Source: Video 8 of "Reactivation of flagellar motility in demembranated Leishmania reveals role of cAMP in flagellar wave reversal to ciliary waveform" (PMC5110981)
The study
The authors strip the membrane from Leishmania donovani promastigotes (the motile, flagellated stage of this parasite) with detergent, restart flagellar beating with ATP, compare it with live cells, and test what cAMP signalling does to the beating.

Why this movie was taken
It shows a live, intact wild-type promastigote (strain AG83), with no detergent extraction, as a comparison for the beating of the reactivated cells. Live cells were filmed in a glucose-supplemented salt solution at about 24 °C, in a glass-bottom dish. Single panel, differential interference contrast at 40X; there is no fluorescent marker, and light and dark shading is optical relief. Images were acquired at 200 per second (5 ms apart) and the movie is stated to play at half real speed; the file repeats frames, with about 200 of 2000 distinct. White and black arrows were added by the authors. Scale bar 10 µm.

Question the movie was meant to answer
How does the flagellum of a live cell beat, in which direction do the waves travel along it, and what does the cell body do meanwhile?

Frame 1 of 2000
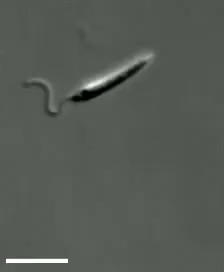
This promastigote is a spindle-shaped cell, its form held by microtubules beneath the membrane, with one flagellum emerging from a pocket at the anterior end. Inside the flagellum, dynein motors on a 9+2 axoneme burn ATP to slide neighbouring doublet microtubules, and because the doublets are tethered, sliding becomes bending; a paraflagellar rod runs alongside and probably stiffens the shaft. In trypanosomatids generally, waves that start at the tip and run to the base pull the cell forward flagellum first, whereas base-to-tip waves are used to reverse or turn. Here the membrane is intact, so the cell supplies its own ATP and keeps its own ions and cAMP signalling, making it the reference for detergent-stripped cells restarted with added ATP.

The flagellum is caught with at least two opposite bends at once, a tight one just ahead of the body and a broader one toward the tip, as expected if bends travel along it rather than the whole shaft swinging like an oar. The body, about 16 µm long, stays nearly straight, so bending is confined to the roughly 12 µm flagellum. One frame cannot show whether these bends are moving, or which way; that requires following a single bend over the next few milliseconds.

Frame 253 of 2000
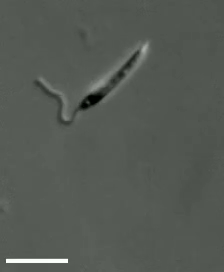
The flagellum is beating repeatedly from base to tip, its dyneins passing bends along the axoneme while the body takes up the reaction. Each sharp bend forms against the flagellar pocket, moves outward to about halfway with an opposite bend behind it, and runs on toward the tip as a fresh one takes its place beside the body. With images 5 ms apart a single bend can be followed all the way, so the direction is seen directly. The authors' arrows mark successive reverse bends starting at the base, 60 ms apart, or about 16 beats per second. Dynein activity is therefore probably switching sides near the axoneme base.

The body rocks with the beat and turns by about 13-15° overall, its centre almost stationary, so the beat is steering the cell rather than pulling it forward flagellum first. The flagellum also stays angled to one side of the body axis. Such a lopsided beat would produce torque; in Leishmania generally, asymmetric base-to-tip waves rotate the cell (PMC7595685).

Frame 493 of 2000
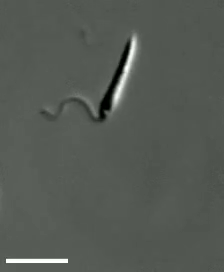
The flagellum keeps sending bends from base to tip. One hooked bend sits beside the flagellar pocket, steps outward, reaches mid-shaft and nears the tip, travelling roughly 8 µm in 60 ms while a reverse bend grows behind it and a new one starts at the base. Fresh basal bends now come about 80 ms apart, near 12 per second, a little slower than before, and the outgoing bend is a deeper hook. Dynein activity is therefore probably switching sides at the base, with each switch propagating distally.

The anterior end swings away from the flagellum as each new basal bend forms, then only partly recovers, so the body turns a net 5–15° per beat about a nearly fixed centre. The starker body shading at the end mostly reflects its new angle to the optics, though a slight roll is possible. This fits a reorienting beat.

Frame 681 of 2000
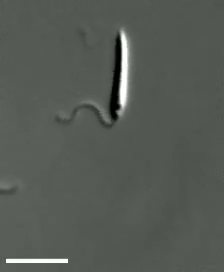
The flagellum completes a little more than one base-to-tip beat. A sharp bend forms against the flagellar pocket, tightens into a hairpin about 3 µm out, and moves to mid-shaft and then the tip, covering roughly 9 µm in 80 ms (a little over 100 µm/s). A reverse bend starts behind it, next to the authors' arrow, and a fresh basal bend has appeared by the end. The beat repeats about 11-12 times per second, as before.

The repeated proximal origin suggests that dynein activity switches near the axoneme base and spreads outward. What triggers the switch cannot be seen here.

The anterior end swings away from the flagellum as each basal bend forms, then returns as the reverse bend develops. This recovery is incomplete over the cycle: the body ends roughly 15-20° further round, with little forward progress, which supports a turning beat.

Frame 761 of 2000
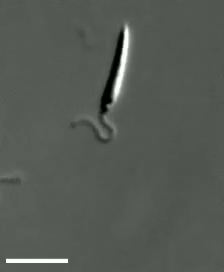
The flagellum runs about half a beat in 40 ms, its bends again travelling from base to tip. The bend beside the pocket sharpens into a hairpin and moves about 4 µm outward, near 100 µm/s, while the older distal bend flattens and runs off the tip. In the last 10 ms or so, a reverse bend starts between pocket and hairpin. Dyneins on the opposing side of the axoneme probably become dominant near the base at that point, before the previous wave has finished.

The body barely turns while the hairpin forms, then its anterior end swings about 8-10° back toward the flagellum's side, beginning as the hairpin's near limb straightens and continuing as the reverse bend appears. It also backs off by about 1 µm, posterior end first, late in the interval, while the hairpin stays nearly fixed in the fluid. Distally moving bends should push the cell this way, so the beat gives some reverse thrust as well as turning, though the next half-beat may cancel it.

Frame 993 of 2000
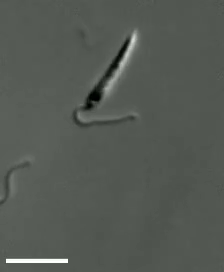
The flagellum departs from its steady base-to-tip beat: the reverse bend stalls instead of running to the tip. It moves out for about 40 ms, then stays roughly 4 µm ahead of the pocket for about 60 ms, tightening into a closed loop. The old hairpin meanwhile keeps going and runs off the end about 65-70 ms into the interval. No opposite bend starts behind the stalled one, so dynein activity probably fails to switch sides near the base, and continued sliding adds curvature. The shaft crosses itself, so it must leave a single plane.

In the last 20 ms the loop opens into a hook beside the pocket, with the distal shaft nearly straight. The body, almost still until then, turns most of about 18°, its anterior end swinging away from that shaft: probably reaction to the unwinding. This looks like a sharp steering stroke. The hook ends about 3 µm from the pocket, nearer the base than the loop was, so relaxation or a change of wave direction are both possible.

A neighbour's flagellum keeps changing shape throughout, so the stall belongs to this cell.

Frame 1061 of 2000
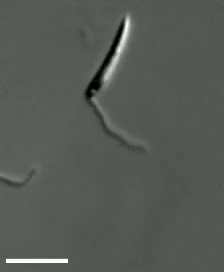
The flagellum passes through a straightened, spear-like phase while probably changing over from base-to-tip to tip-to-base waves. The stalled hook moves back to the flagellar pocket within about 12 ms and then opens out, which looks more like a reversed bend than simple relaxation. The shaft then extends almost straight for 10-15 ms, spanning nearly its full 12 µm, and the authors place an arrow at its tip. Meanwhile a shallow bend appears near the tip and runs perhaps 4 µm toward the base by the end, though it is so low that its speed is rough. Dynein activity is probably now being initiated distally. A fall in cAMP could favour that, since raising cAMP makes Leishmania beat base to tip more often (PMC12637542), but no signal is visible here.

The body turns with both phases. Its anterior end first swings up to about 10° away from the flagellum, moving into the hook, which stays nearly fixed in the fluid. It then swings back 10–15° as the shaft opens, and the whole cell shifts about 2 µm posterior end first, probably recoil. Forward swimming has therefore not started yet.

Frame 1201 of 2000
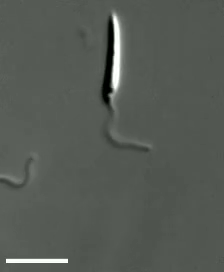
The flagellum is now cycling repeatedly in a tip-to-base beat, so the changeover is holding. A distal bend steps inward from about 8 to 7, 6, 4.5 and then 2 µm from the pocket in about 20 ms, near 300 µm/s, as the next forms near the tip, and successive bends make the same run. Similar shapes recur every 24-25 ms or so, about 40 beats per second, roughly four times the rate of the preceding base-to-tip beat.

Dyneins probably switch sides distally, with bending spreading toward the pocket. The body rocks roughly 5–12° with each stroke and turns a net 20°, its anterior end moving toward the flagellum's side. Its centre hardly advances, so the new beat is still mainly steering.

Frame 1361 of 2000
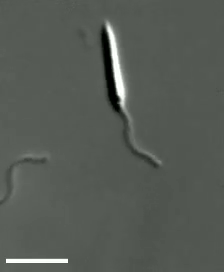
The flagellum has settled into a fast, regular tip-to-base beat, and the cell is now beginning to swim flagellum first. Each bend forms in the distal shaft, moves inward past 4–5 µm and ends as a sharp bend against the flagellar pocket while its opposite follows behind. This recurs roughly every 26-27 ms: three beats at about 37-38 per second, slightly slower than before. The body advances about 1.4 µm anterior end first (15–20 µm/s), as expected, since tip-to-base waves pull trypanosomatids forward.

The body rocks with each stroke, its anterior end swinging away from the flagellum when the sharp bend reaches the pocket and returning afterward. It keeps a net turn of 10–15° toward the flagellum's side. At matching phases, the angle between body and shaft falls by roughly 20°, so the cell is lining up behind its flagellum. The beat is thus shifting from mainly steering toward propulsion, probably with dynein switching now regular and initiated distally.

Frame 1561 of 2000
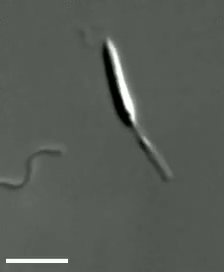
The promastigote is now swimming steadily flagellum first and is probably rolling about its long axis. Its body advances about 2.8 µm in 100 ms (25–30 µm/s), faster than before, while tip-to-base waves continue.

The flagellum's alternating S-shapes flatten over successive beats until the shaft looks nearly straight. Yet that straight shaft spans only about 10.5 µm, less than its roughly 12 µm contour, and it is not at rest: a short, high-contrast patch appears near the tip and moves from about 8 to 2-3 µm from the flagellar pocket in 14 ms, near 350 µm/s. A weaker patch left the tip about 30 ms earlier, one beat before. Each patch is probably where a bend makes the shaft run steeply toward or away from the viewer, so the wave persists with the beat plane almost edge-on. In Leishmania mexicana, some cells have been seen to rotate their beat plane from parallel to perpendicular to the focal plane (PMC6737910). A slightly more bowed body outline fits a roll, as does the continued advance; a weakening beat should slow the cell.

The body turns only about 5° further toward the flagellum's side, with less rocking visible, so steering has largely given way to propulsion.

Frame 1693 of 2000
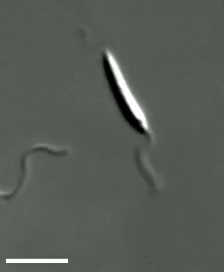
The flagellum is pulling the cell forward with tip-to-base waves. A distal bend moves from near the tip to about 6 µm and then 4 µm from the flagellar pocket. The next bend repeats the run, from roughly 8 to 5 to 1 µm, at about 300 µm/s. Matching positions recur about every 30 ms, near 33 beats per second, slower than the 37-40 soon after the changeover.

The straight shaft becomes strongly bent within 20 ms, so the beat had not faded, which favours the earlier roll: bends are now back in the image plane. Late in the interval part of the shaft seems to vanish between two bends. The missing part always lies along the direction in which the body itself loses contrast, so this is an optical gap rather than a break, and it travels toward the body with the bends. The distal shaft also softens and may be slightly out of focus.

The body advances nearly 2 µm (about 28 µm/s) and turns about 10°, over half of it in the last 11 ms as a bend reaches the pocket. That late swing may be mostly rocking, with propulsion still dominant.

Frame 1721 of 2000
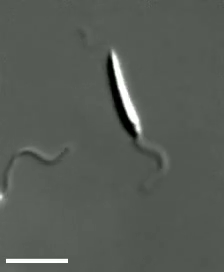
The flagellum carries one half-beat of its tip-to-base wave up to the body, and this can be followed almost image by image. A bend starting near the tip moves about 3 µm closer to the flagellar pocket in roughly 14 ms, at about 200 µm/s, and deepens on the way. The opposite bend ahead of it runs into the pocket. Half a beat in about this time fits a rate a little over 30 per second. Dyneins that start bending distally are probably still recruiting neighbours toward the base as curvature grows.

The shaft segment missing beside the pocket returns as a continuous flagellum once it turns out of the low-contrast direction, while the tip fades as it turns into that direction, as expected for an optical gap.

The body turns about 11°, its anterior end swinging toward the convex side of the bend reaching the pocket, but advances only about 0.2–0.3 µm. This is mainly recoil within a stroke, so it need not be lasting steering. The neighbour's flagellum also passes bends toward its body, so this wave direction is not unique to the followed cell.

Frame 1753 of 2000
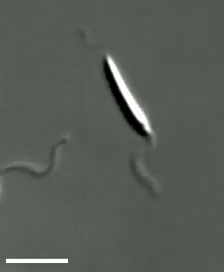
The flagellum delivers the bend followed in the last note all the way to the body, completing roughly the next half-beat of its tip-to-base wave. That bend steps from about 6 to 5 to 3 to 1 µm from the flagellar pocket in 16 ms, near 300 µm/s, while the opposite bend follows it inward from about 7 to 5 µm. Dynein activity is therefore probably alternating sides distally again, before the earlier wave has finished at the base.

The anterior end swings about 12° toward the arriving bend's convex side, mostly in the first 10 ms, then slows as the bend reaches the pocket. The body advances about 0.3-0.5 µm, consistent with steady forward swimming, although half a beat cannot separate rocking from lasting steering.

The faint segment between the two bends moves inward with them, lying along the DIC shear direction each time, again as expected for an optical gap. The blurred distal shaft may still be slightly out of focus.

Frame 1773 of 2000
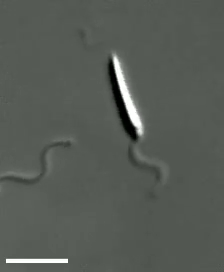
The flagellum carries the next opposite bend into the flagellar pocket, so tip-to-base waves alternate sides without pause. This bend was about 5 µm out and is now roughly 2 µm from the pocket after 10 ms, near 300 µm/s as before. Behind it, the next reverse bend deepens from a slight curve near the tip and moves inward to about 8 µm. Distal dyneins have therefore probably switched sides again while the earlier wave is still on the shaft.

The anterior end swings about 12-13° toward the arriving bend, which stays nearly fixed in the fluid, and the posterior end moves the other way. This largely undoes the previous half-beat's 12° swing, so that was rocking rather than lasting steering. Net advance is small over this short stroke.

The shaft beside the pocket is visible again as its orientation changes, while a similarly oriented segment near the tip has faded, which fits DIC shear better than defocus.

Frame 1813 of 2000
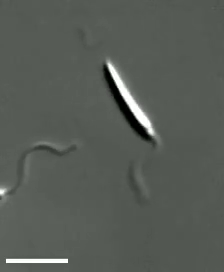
The flagellum completes about three-quarters of a tip-to-base beat, again at roughly 300 µm/s. The bend left about 7 µm out in the last note moves to about 6, 5, 3 and then 1 µm from the flagellar pocket in 20 ms. The next reverse bend forms at the tip and reaches about 5 µm, so distal dyneins have probably switched sides once more.

The body barely moves while the earlier bend dies at the pocket. Its anterior end then swings about 16° toward the arriving bend's convex side, fastest as that bend closes on the body. The body advances about 0.6 µm, matching its earlier 25–30 µm/s, while the bend slips backward through the fluid, as expected if rearward waves pull the cell forward.

The shaft vanishes between the two bends, where it lies along the direction of the DIC relief on the body. That further supports an optical gap, although the soft distal shaft may still be slightly out of focus.

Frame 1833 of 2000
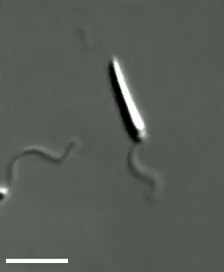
The flagellum carries the following reverse bend toward the body, so the tip-to-base beat continues to alternate sides. This bend goes from about 5 to 3 µm from the flagellar pocket in 10 ms, within the earlier 200-300 µm/s. The old opposite bend has vanished into the pocket, and a new one has grown from a slight curve near the tip and now sits about 8 µm out. Distal dyneins have therefore probably switched sides again.

The anterior end swings about 12° toward the arriving bend's convex side, slowly for the first 5 ms and then roughly 10° in the next 5. This reverses most of the last note's 16° swing, so that was again largely rocking. The centre hardly advances over this short stroke.

The bowed body looks straighter after the swing. The anterior end may flex slightly under flagellar load, although a small roll would look similar. The shaft is now continuous to the pocket, having turned away from the relief direction, which again supports an optical gap.

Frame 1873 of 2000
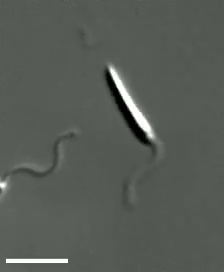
The flagellum carries another tip-to-base bend to the body, closing almost one full beat since frame 1813. The bend last seen about 8 µm out moves to about 6, 4.5, 3 and then 1-2 µm from the flagellar pocket in 20 ms, again near 300 µm/s. The next reverse bend appears near the tip while this one is still mid-shaft, so distal dyneins probably switch sides before the earlier wave has reached the base.

The anterior end first finishes the previous swing by about 5° and pauses. It then swings roughly 15° toward the arriving bend's convex side, nearly all in the last 10 ms. Since frame 1813 these swings almost cancel, so the heading is nearly restored and there is little lasting steering. Over the same 30 ms or so the body gains nearly 1 µm, about 30 µm/s, so the beat is mainly propulsive.

The body's slight bow returns with the swing, which suits flexing within each stroke or a back-and-forth roll better than a slow, continuous roll.

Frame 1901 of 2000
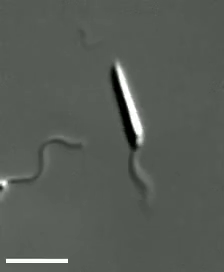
The flagellum runs the next opposite bend toward the body, so alternation continues, with nearly half a beat in these 14 ms at a rate of about 30 per second. This bend moves from about 8 to 7, 4.5 and then 3 µm from the flagellar pocket, roughly 350 µm/s, while the old bend dies at the pocket. A new reverse bend appears near the tip by the end, at about 8 µm, so distal dyneins have probably switched sides again before this wave reaches the base.

The body nearly pauses for the first 5 ms. Its anterior end then swings about 16° toward the arriving bend's convex side, roughly 8° per image, cancelling the previous 15° swing; net advance is negligible over this half-beat. The body's bow disappears with the swing, repeating the pattern at frame 1833, so bowing seems tied to the stroke.

The neighbour's flagellum again moves its bends bodyward, roughly 2 µm here, so both cells are using tip-to-base waves.

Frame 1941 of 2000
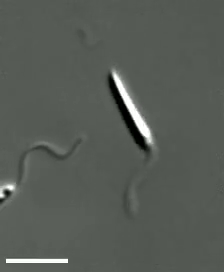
The flagellum carries another reverse bend in from the tip, so tip-to-base waves still alternate sides. This bend moves from about 8 to 6, 4, 2.5 and then 1-1.5 µm from the flagellar pocket in 20 ms, near 300-350 µm/s, while the older bend dies at the body. The next bend appears near the tip once this one is about 2.5 µm out, so distal dyneins have probably switched sides again.

Similar phases in frames 1753, 1813, 1873 and 1941 are 30-34 ms apart, so the beat is running at about 30-33 per second, down from about 40 soon after the changeover.

The body's heading is almost steady for 10 ms, then its anterior end swings 11-12° toward the arriving bend's convex side, undoing most of the previous swing. The body advances about 0.8-1 µm, at least as fast as before, so propulsion continues.

The neighbour's bends move about 2-3 µm bodyward as its body comes further into view flagellum first, consistent with the same pulling beat.

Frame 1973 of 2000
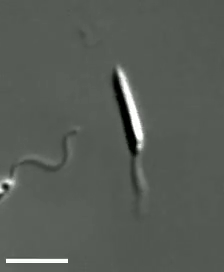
The flagellum brings one more alternating tip-to-base bend to the body, so the beat that replaced the early base-to-tip waves is still running as the movie nears its end. The bend moves from about 8 to 6, 3.5 and then 2-2.5 µm from the flagellar pocket in 16 ms, near 350 µm/s. A reverse bend is already 5-5.5 µm out, so distal dyneins have probably switched sides again. Similar phases at frames 1833, 1901 and now are about 35 ms apart, again near 30 beats per second.

The body barely turns for 5 ms, swings 8-9° in the next 5, then slows, its anterior end moving about 12° toward the arriving bend's convex side. That cancels the last swing, and net advance is negligible over this half-beat. The shaft ends fairly straight; one image cannot tell a shallower beat from a tilted beat plane.

The neighbour's bends move 2-3 µm bodyward while a new one forms at its tip, showing distal initiation more plainly.

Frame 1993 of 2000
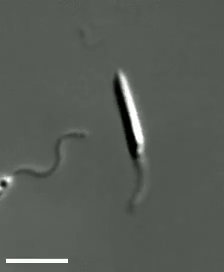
The flagellum is still sending tip-to-base waves and pulling the cell forward, but its beat now probably lies partly out of the image plane. The bend last seen 5-5.5 µm out moves to about 3-4 µm from the flagellar pocket in 10 ms, roughly 200 µm/s, as the distal shaft swings across and forms one broad arc. No new reverse bend is clear at the tip.

The body keeps its heading within 1-2° but advances about 0.8 µm, mostly in the last 5 ms. This looks like a surge within the stroke and should not be taken as a cruising speed.

The shaft spans only about 9-10 µm of its 12 µm contour and the usual rocking is missing, yet thrust continues. That favours a tilted beat plane over a weaker beat, probably another roll as at frame 1561, though a faded tip could also shorten the shaft.

The neighbour's bends again move about 2 µm bodyward as its distal bend grows.

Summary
The promastigote swims with one flagellum, in which dynein-driven doublet sliding becomes travelling bends, and the wave direction sets whether the cell mostly turns or advances. By the stated 5 ms interval, the movie covers about 1 s. For roughly the first 0.4 s, sharp, lopsided bends ran base to tip at about 100 µm/s while the body rocked and turned about 45° with little progress; the beat slowed from about 17 to 9 per second as its hooks deepened into hairpins. Between about 0.4 and 0.5 s (frames 841–993), a proximal bend stalled, closed into a loop and opened into a hook that moved back to the pocket. The shaft then extended almost straight, like a spear (near frame 1033). A shallow distal bend was moving inward by about 0.53 s (frame 1061), and by 0.6 s the flagellum was beating tip to base, at first near 40 per second and later about 30. The heading turned roughly 60° between frames 993 and 1693, so steering continued well into the new beat. The cell then lined up behind its flagellum and swam flagellum first at 25–30 µm/s, with rocking that largely cancelled over each beat.

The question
The movie answers this clearly for the two steady beats, and partly for the moment between them. This live flagellum uses both directions, and single bends can be followed image by image in each. Base-to-tip waves run from the start to about frame 840; the body mainly turns, with slight posterior-first recoil. Tip-to-base waves run from about frame 1100 to the end. Once the cell is swimming, the anterior end swings about 12–16° per half-beat, alternately, while the body is pulled forward. The changeover itself is less certain because the first inward distal bend is shallow. One cell also cannot show how often live cells switch.

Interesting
1. A stalled, tightening loop preceded the reversal, and that same bend then returned to the base. In the opposite switch, from tip-to-base to base-to-tip, a wave also stalls and reverses (PMC7595685), so a stalled bend may mark switching either way. I am confident of the stall, but one event cannot establish cause. Raising cAMP increases base-to-tip beating (PMC12637542), so a fall in cAMP is one possible trigger. Film many spontaneous reversals at 500–1000 images per second, and test whether changing calcium or cAMP alters how often stalls lead to reversal.

2. The two beats differ in more than direction: tip-to-base bends travelled about three times faster, at two to four times the frequency, which then declined. The beats may use differently regulated dyneins: in Leishmania mexicana, outer arms are needed for tip-to-base beats and the inner arm dynein d matters most for base-to-tip beats (PMC12637542), while losing the distal outer-arm docking complex increases base-to-tip beating (PMC11971395). I am confident of the difference and of the decline in this cell, but not of its cause. Track curvature in both modes in those mutants, and ask whether frequency always falls after a reversal.

3. The flagellum twice appeared flattened while thrust continued (frames 1561 and 1993), suggesting that the cell rolls and its beat plane turns. The first case is the stronger, because a high-contrast patch still ran from tip to base along the straight-looking shaft. DIC also hides shaft segments lying along its shear direction, which explains the gaps seen later. Use fast multi-plane or holographic imaging, with an off-axis mark on the body to measure roll.

